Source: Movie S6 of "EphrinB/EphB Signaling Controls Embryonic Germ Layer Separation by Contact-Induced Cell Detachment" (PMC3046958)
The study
The authors place small tissue explants on dissected blastocoel roofs (BCR, which is ectoderm), film the reconstituted boundary live, and test what ephrinB ligands, EphB receptors, RhoA and Rac do in the behaviour of cells there.

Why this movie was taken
It is the ectoderm-on-ectoderm control for movies of mesoderm explants on BCR, with control morpholino or ephrin depletion. No morpholino is mentioned for this one. Both tissues carry membrane labels: red is membrane mCherry and green is membrane GFP. In this series test explants carry mCherry and the BCR carries GFP, so the red tissue on the left should be the explant and the green tissue on the right the BCR; the caption does not state this. Single-panel live confocal view, probably spinning disc with a 40x oil objective. 26 frames; frame interval and scale are not given for this movie.

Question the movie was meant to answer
How do cells of the two ectoderm pieces behave over time at the interface between them, and within each piece?

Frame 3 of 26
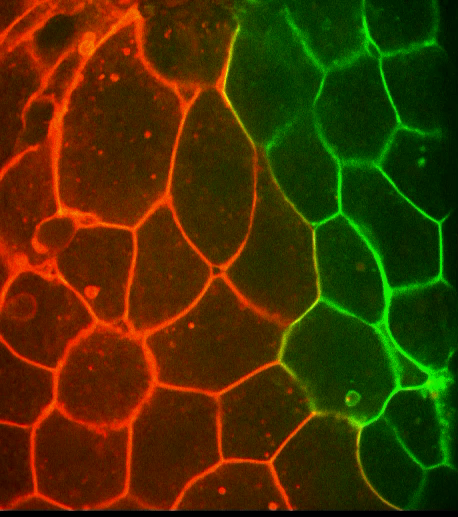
The movie follows the reconstituted contact between two pieces of gastrula ectoderm, presumably an mCherry-labelled explant and a GFP-labelled blastocoel roof (BCR). Inner BCR cells adhere largely through C-cadherin, which is linked to cortical actin. Contacts persist as long as adhesion outweighs cortical contraction and local repulsion. EphrinB ligands on one cell activate EphB receptors on its neighbour, and this can work through RhoA and Rac to raise contractility and pull membranes apart. In the embryo, such signalling is thought to help keep mesoderm separate from ectoderm. This control asks whether cells sharing one tissue identity also detach at an experimental interface, or treat each other like neighbours within their own piece.

At this early point the two pieces are already joined. Membrane mCherry and GFP coincide along much of the interface, so cells from each side are apposed too closely to resolve, with no continuous cleft. The interface bends with individual cell outlines and meets ordinary cell-cell junctions, much like contacts inside each tissue. Both pieces are mostly tightly packed, with small spaces at some vertices. The explant also has rounded membrane profiles, probably blebs or cell fragments, and mCherry puncta, probably endocytic vesicles. One frame cannot show whether these contacts are stable.

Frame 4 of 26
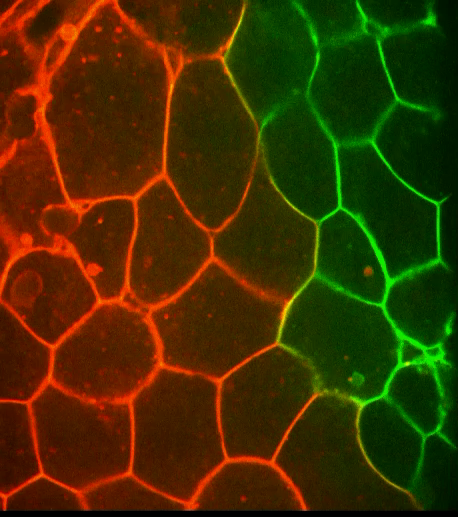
The mCherry explant cells exchange neighbours while staying attached. In the previous frame, four of them met around a tiny gap, one row in from the interface. Now the cells on either side of that gap share a short new junction, which separates the cells above and below, as in a T1 transition. In other epithelia, actomyosin shortens the old contact and cadherin adhesion lets the new one grow, and that is probably happening here. A small change in focal plane could also alter the apparent contact.

Across the interface, mCherry and GFP membranes remain apposed and no cleft opens, although the tissue shifts unevenly and one shared edge near the middle shortens. Apposed membranes can therefore change length without detaching over this interval. If ephrin/Eph repulsion is acting here, it is not strong enough to separate them. An mCherry-positive body in one GFP cell looks brighter, possibly explant membrane it has taken up, but focus could explain that.

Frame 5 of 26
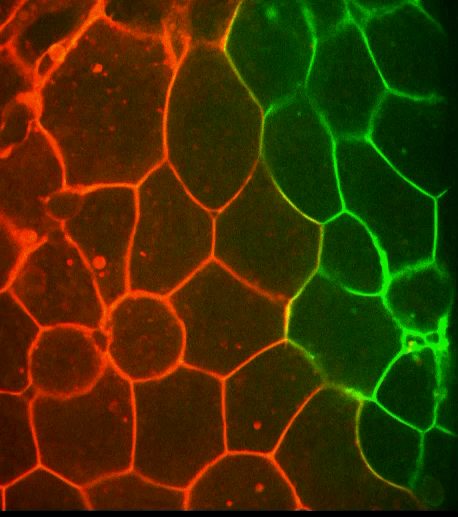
An explant cell has divided while staying within the tissue, and at the interface another explant cell has gained a new BCR neighbour. The large mCherry-outlined cell, two to three rows behind the interface, is replaced by two rounded cells of roughly half its area each, which favours cytokinesis over a neighbour arriving from another depth. An actomyosin ring controlled by RhoA normally drives such furrowing. The daughters still touch, and neighbours converge on the notch between them, leaving a small space there. They remain round, probably because cortical tension is still high.

At the interface, the tapered tip of one explant cell had reached between the tall explant cell above it and the BCR. That tip has drawn back, and the tall cell now shares an edge about two-fifths of a cell wide with a BCR cell it barely touched before. mCherry and GFP coincide along this edge and no cleft opens, so ectoderm cells can complete a neighbour exchange across the boundary. Lower down, two BCR cells lose about half of the short edge they share beside an explant cell, so a second exchange may be starting. The earlier T1 junction in the explant has lengthened.

The mCherry body in the GFP cell is no longer visible, so its earlier brightening was probably a change of focus and is weak evidence for uptake.

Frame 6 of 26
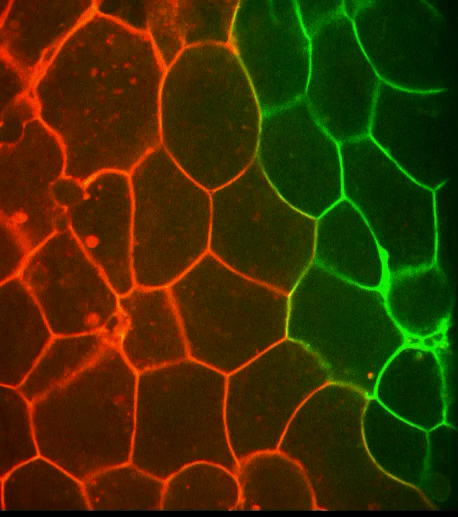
The two daughters leave mitotic rounding and settle back into the explant's packing. Their circular outlines have become a wedge and a four-sided profile, and straight shared edges replace the curved ones. Cortical tension is probably falling as the daughters rebuild cadherin contacts, so adhesion can flatten membranes against each other again. Both profiles are also smaller, because flattening or a tilt through the focal plane reduces the section seen. They now meet only at a narrow, membrane-rich knot with a small space, probably folded furrow membrane and perhaps the midbody.

At the lower edge, one explant cell is replaced by two domed profiles separated by a new membrane, probably a second division, though most of the cell lies outside the field.

The T1 junction lengthens further as the explant cell above it, which touches the BCR, rounds up. That cell keeps its shared membrane with the BCR, and no cleft opens along the interface, so cross-tissue adhesion withstands this shape change.

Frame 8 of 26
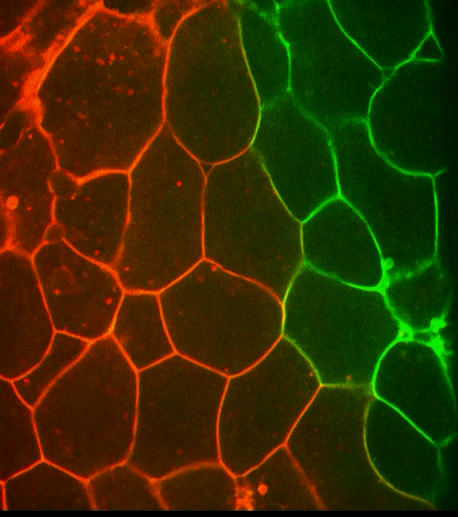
The neighbours of the first dividing cell have closed in between its daughters, so the division ends in a local neighbour exchange. The membrane-rich knot is gone, and the cells above and below it share a short, clean junction that separates the daughters in this plane. A midbody link could persist above or below. The folded furrow membrane was probably flattened or internalised as new cadherin contacts formed, though focus may contribute to its loss. The pair at the lower edge follows the same course: their domes flatten and a similar knot appears, strengthening the case for a second division.

In the BCR, contact gives way between two cells near the outer margin. They have shared a straight edge since the start, and now a small space opens at each end of it. Adhesion can therefore loosen locally inside one tissue.

At the interface, the edge between two BCR cells has shrunk to a point, so both now meet a third BCR cell's flank and an explant cell at one four-way corner. Higher up, the rounded explant cell elongates and keeps its new BCR neighbour. mCherry and GFP membranes stay apposed, so these changes proceed without detachment of explant from BCR.

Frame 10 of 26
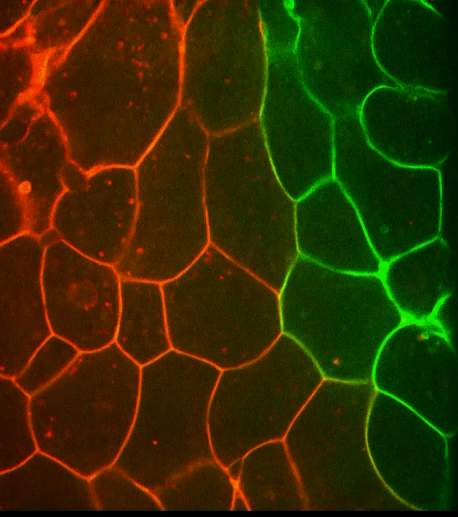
The explant cells extend their recently formed contacts, turning the neighbour exchanges into stable packing. The junction separating the first division's daughters lengthens in steps. The earlier T1 junction also grows as the cell above it draws back along the interface. That cell's domed lower edge flattens and the gap beneath it closes, so cortical tension is probably falling as cadherin contacts spread. Its edge with the BCR neighbour it gained earlier has grown to about three-fifths of a cell width, and the cell below gains length along the BCR with no cleft, so cross-tissue contacts can be redistributed without detaching.

In the BCR, the two cells near the outer margin now come largely apart. Angular spaces up to nearly half a cell wide open along the edge they shared, and then the two cells face each other as rounded profiles across a crumpled border. Both cells and their edge were present from the start, so this is probably a local loss of adhesion and not a division, although part of a cell from another depth could fill the spaces.

At the explant's lower edge, the knot between the presumed daughters condenses into a tight crossing below a small space. An mCherry body moves deeper into a GFP cell's profile, which modestly revives the case for uptake of explant membrane; a fragment lying above or below remains possible.

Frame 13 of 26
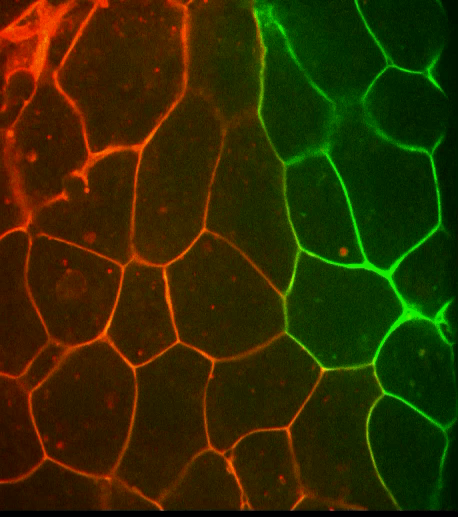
The two pieces exchange neighbours across their interface at a second place. A lower explant cell and two GFP-labelled cells met a third GFP cell at one four-way point, where two of the BCR cells had shared an edge at the start. That point opens steadily into an edge carrying both labels, about a third of a cell wide, giving the explant cell a new BCR neighbour. BCR cells rearrange similarly nearby, where a membrane-rich four-cell corner resolves into a new short junction. Cadherin adhesion probably supports growth of both contacts. The absence of a cleft suggests that any ephrin/Eph repulsion here is too weak to block new cross-tissue contact.

The two BCR cells that had come apart near the outer margin re-join: their facing borders straighten, the spaces between them shrink, and they regain one shared edge. The detachment was therefore transient, as expected where adhesion is only locally outweighed. In the explant, neighbours close above a corner space, leaving it within a two-cell junction, so contacts seal unevenly.

The mCherry body followed earlier disappears from its GFP cell, while a brighter one appears in the BCR cell above it, leaving uptake unresolved.

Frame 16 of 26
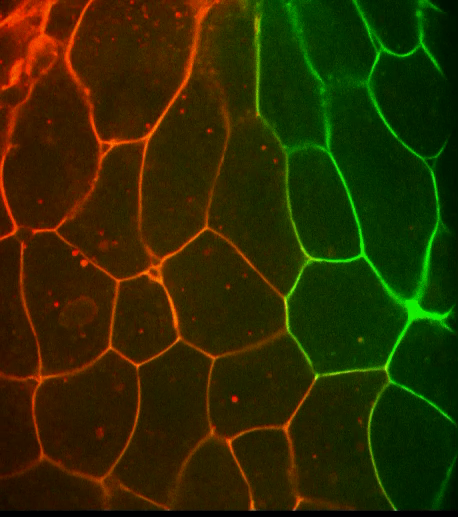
One daughter of the first explant division leaves this plane. It had shrunk to about a quarter of its size just after division; now it narrows further to a small knot and vanishes as its neighbours meet where it lay. It may move to another depth, or the tissue may tilt. The other daughter stays, while the explant cell above it loses the edge they share: that edge shrinks to a membrane-rich corner, probably by junctional actomyosin contraction.

Farther from the interface, the rounded space seen since the start, latterly stranded within a two-cell junction, finally closes. The flared membranes join into one continuous junction, probably as cadherin contacts spread. One of those cells then gains a short edge with the cell below, beside a small corner space.

In the BCR, the recently formed junction lengthens several-fold, fastest at the end, as the outer cell loses its edge with the interface cell and membrane gathers at the shared corner.

The lower cross-tissue contact shortens to under half its greatest length, while the adjacent explant-BCR edge lengthens. No cleft opens, so partners trade contact length without detaching; this neighbour exchange looks reversible rather than settled.

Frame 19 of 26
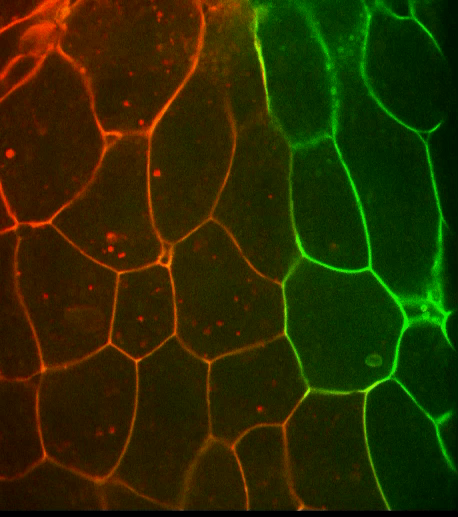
The cells at the interface reverse their second neighbour exchange. The lower explant cell's short contact with the third BCR cell disappears from this plane, and the two BCR cells flanking it meet along a new edge, restoring the arrangement seen at the start. That edge opens within one frame and is longer by the end. Junctional contraction probably removed the mixed contact while cadherin adhesion extended the BCR one. The new edge first carries almost only GFP, then clear mCherry as well, so explant membrane probably still lies along it just above or below. The explant cell remains joined to both flanking cells, so losing one partner does not start separation.

In the BCR, the membrane-rich corner opens into a small pocket containing rounded GFP profiles, probably as gathered membrane unfolds around fluid, though focus may contribute. In the explant, the collapsed edge becomes a small space between four cells, so small gaps are not specific to the interface.

A ring-shaped body outlined by GFP, with a little mCherry beside it, is visible in the BCR cell bordering the new edge. A similar ring lay in the same cell at the start, so this is probably a large vesicle coming back into focus rather than something newly acquired. A bright mCherry body in the BCR cell above flickers but persists.

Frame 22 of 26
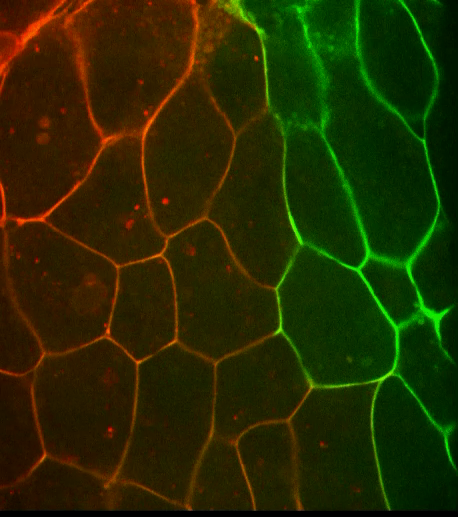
A BCR cell probably enters this plane between its neighbours from another depth. The corner I called a pocket abruptly enlarges into a cell-sized profile, parting the outer cell from the large interface cell. It then more slowly gains a short edge with the upper interface cell. Its junction-like borders and dark, cytoplasm-like interior favour an intercalating cell over unfolding membrane around fluid. A small profile stood at this corner in the first frames and closed to the membrane-rich patch, so the same cell may have slipped out of the plane and back; a tilt through focus also remains possible. Radial intercalation of deep cells is known to thin and spread the BCR during epiboly [PMC4865533], but its direction cannot be read here.

In the explant, the space between four cells closes to a point and a junction extends there, at right angles to the edge that collapsed earlier. The two flanking cells are now neighbours and the cell above is cut off from the remaining daughter: a completed T1 exchange.

Across the interface, the large BCR cell lengthens its edge with an upper explant cell. The BCR edge formed by the reversal shortens by about two-fifths and keeps its mCherry signal, so explant membrane stays close. No cleft opens. The ring-shaped body fades, leaving its origin unresolved.

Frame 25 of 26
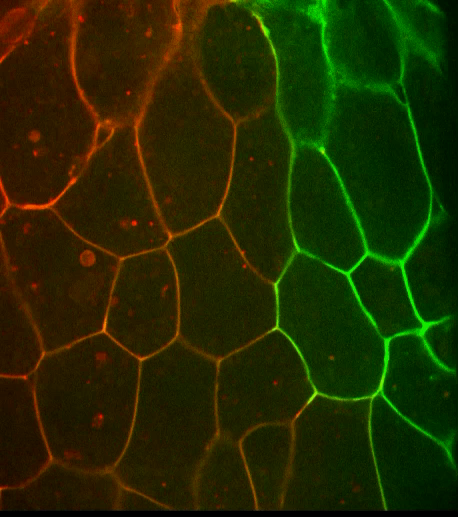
The cells keep trading contact length across the interface without separating. The BCR edge left by the earlier reversal lengthens at first and loses most of its mCherry signal, then shrinks abruptly by nearly half, bringing the lower explant cell's corner back beside the third BCR cell. They have not regained a resolvable contact, so this arrangement is still unsettled. The large BCR cell also loses part of the edge it had gained with an upper explant cell. Fluctuating junctional tension, balanced by cadherin adhesion, probably drives these changes.

The presumed intercalating BCR cell expands its profile by nearly half and then levels off, while the large interface cell beside it shrinks slightly. It extends its edge with the upper interface cell, and its once-blurred lower border sharpens. This favours a cell over a fluid cavity, though focus may contribute.

Nearer the outer margin, another BCR cell's tapered tip withdraws, leaving a tiny corner space. In the explant, a corner space that had closed a few frames earlier reopens. Such gaps occur within both pieces while no cleft opens between them, weakening any case for repulsion specific to this ectoderm-ectoderm contact.

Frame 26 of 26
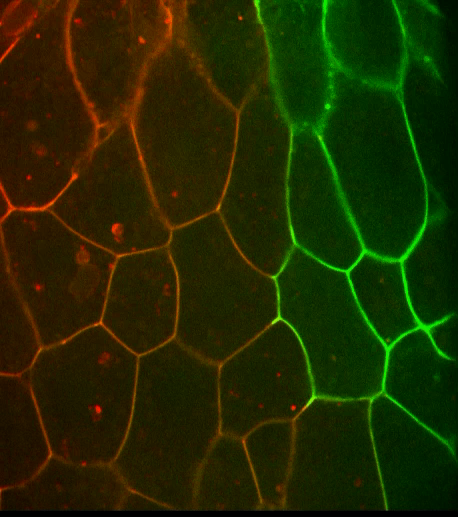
The two ectoderm pieces end the movie joined, with the cells making small adjustments and completing no clear neighbour exchange across the interface. The tiny space left near the BCR's outer margin closes, probably because cadherin contacts spread across it, although a slight change of focus could also hide it. The explant's small corner space blurs but is not clearly sealed, and the short explant junction made by the latest T1 exchange lengthens modestly.

An upper BCR cell's edge with the explant lengthens slightly as its upper corner shifts with the surrounding tissue. Membranes of the two pieces stay apposed along the resolvable interface, and no cleft opens; bleaching has dimmed mCherry to about half, so very small gaps would now be harder to see.

Across the movie, ectoderm cells traded contact length at the interface and exchanged neighbours there twice, once lastingly and once reversibly, while also rearranging within each piece. The clearest transient detachment was between two BCR cells, not between the pieces. Adhesion apparently outweighed any sustained repulsion. This does not show that ephrin/Eph signalling was absent, only that it did not cause visible, lasting separation here.

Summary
Ectoderm cells stay together when cadherin adhesion outweighs cortical tension and any ephrin/Eph repulsion, and they can still move when adhesion and junctional contraction remain dynamic. Only frame numbers give timing here. By frame 3, the presumed mCherry explant and GFP BCR were already joined, with small spaces at some corners.

Explant cells exchanged neighbours from frames 3 to 4. One divided by frame 5, neighbours had met between its daughters by frame 8, and one daughter left the plane by frame 16. At the interface, one explant cell gained a new BCR neighbour by frame 5 and kept it. A second explant cell gained one at frames 10-13, after two BCR cells had lost their shared edge (frames 4-7); by frame 17 that contact was gone and the BCR edge had re-formed, and its length then fluctuated.

Within the BCR, two cells came partly apart at frames 8-11 and re-joined by frame 13. Between frames 19 and 24, a cell-sized profile enlarged between BCR cells, probably by intercalation from another depth. No cleft opened between the pieces through frame 26.

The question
At the interface, ectoderm cells stayed attached and remodelled their contacts: they traded edge length and exchanged neighbours twice, once lastingly (frames 3-5) and once reversibly (frames 4-17). The mCherry and GFP membrane peaks coincide to about 1% of a cell diameter; the same measure on the control-mesoderm movie (S3) finds wide gaps along roughly a third to three-fifths of the boundary. Within each piece, cells rearranged similarly, with T1 exchanges in the explant (frames 3-5 and 13-21), small transient gaps, and one brief detachment between BCR neighbours.

The movie answers the descriptive question clearly for resolvable contacts in this plane: no lasting separation occurs. It answers only partly whether the interface behaves exactly like the interior, because the cells are few, the time scale is unknown, and mCherry bleaches to about half. It cannot show whether ephrin/Eph signalling was absent or merely too weak. Later work found such signalling within each tissue too, strong enough to overcome adhesion only at the ectoderm-mesoderm boundary [PMC4172438].

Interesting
1. One daughter of the explant division shrinks steadily, to about a quarter by frame 13, and is gone by frame 16, while its sister stays. Division plus neighbour insertion may move cells between depths. I am fairly sure it leaves the plane, but unsure whether it moves or the tissue tilts. Z-stacks with a nuclear marker would distinguish these.

2. The BCR profile that opens at frames 19-22 grows until frame 24 and acquires sharp borders, suggesting that radial intercalation continues beside a reconstituted boundary. A small profile closed at the same corner in frames 3-5, so one cell may have left the plane and returned. Confidence is moderate; focus and a fluid cavity are not excluded. Mosaic cytoplasmic labelling and z-stacks would test it.

3. Bright mCherry bodies occur within GFP cell profiles, one flickering through frames 13-20. They could be partner membrane taken up by trans-endocytosis, which is known for Eph/ephrin complexes. Confidence is low: fragments could lie above or below, and fainter bodies also occur in BCR cells away from the explant here and in movie S3. Tagged EphB/ephrinB, z-stacks and dynamin inhibition would test this, ideally with ephrin-depleted explants.

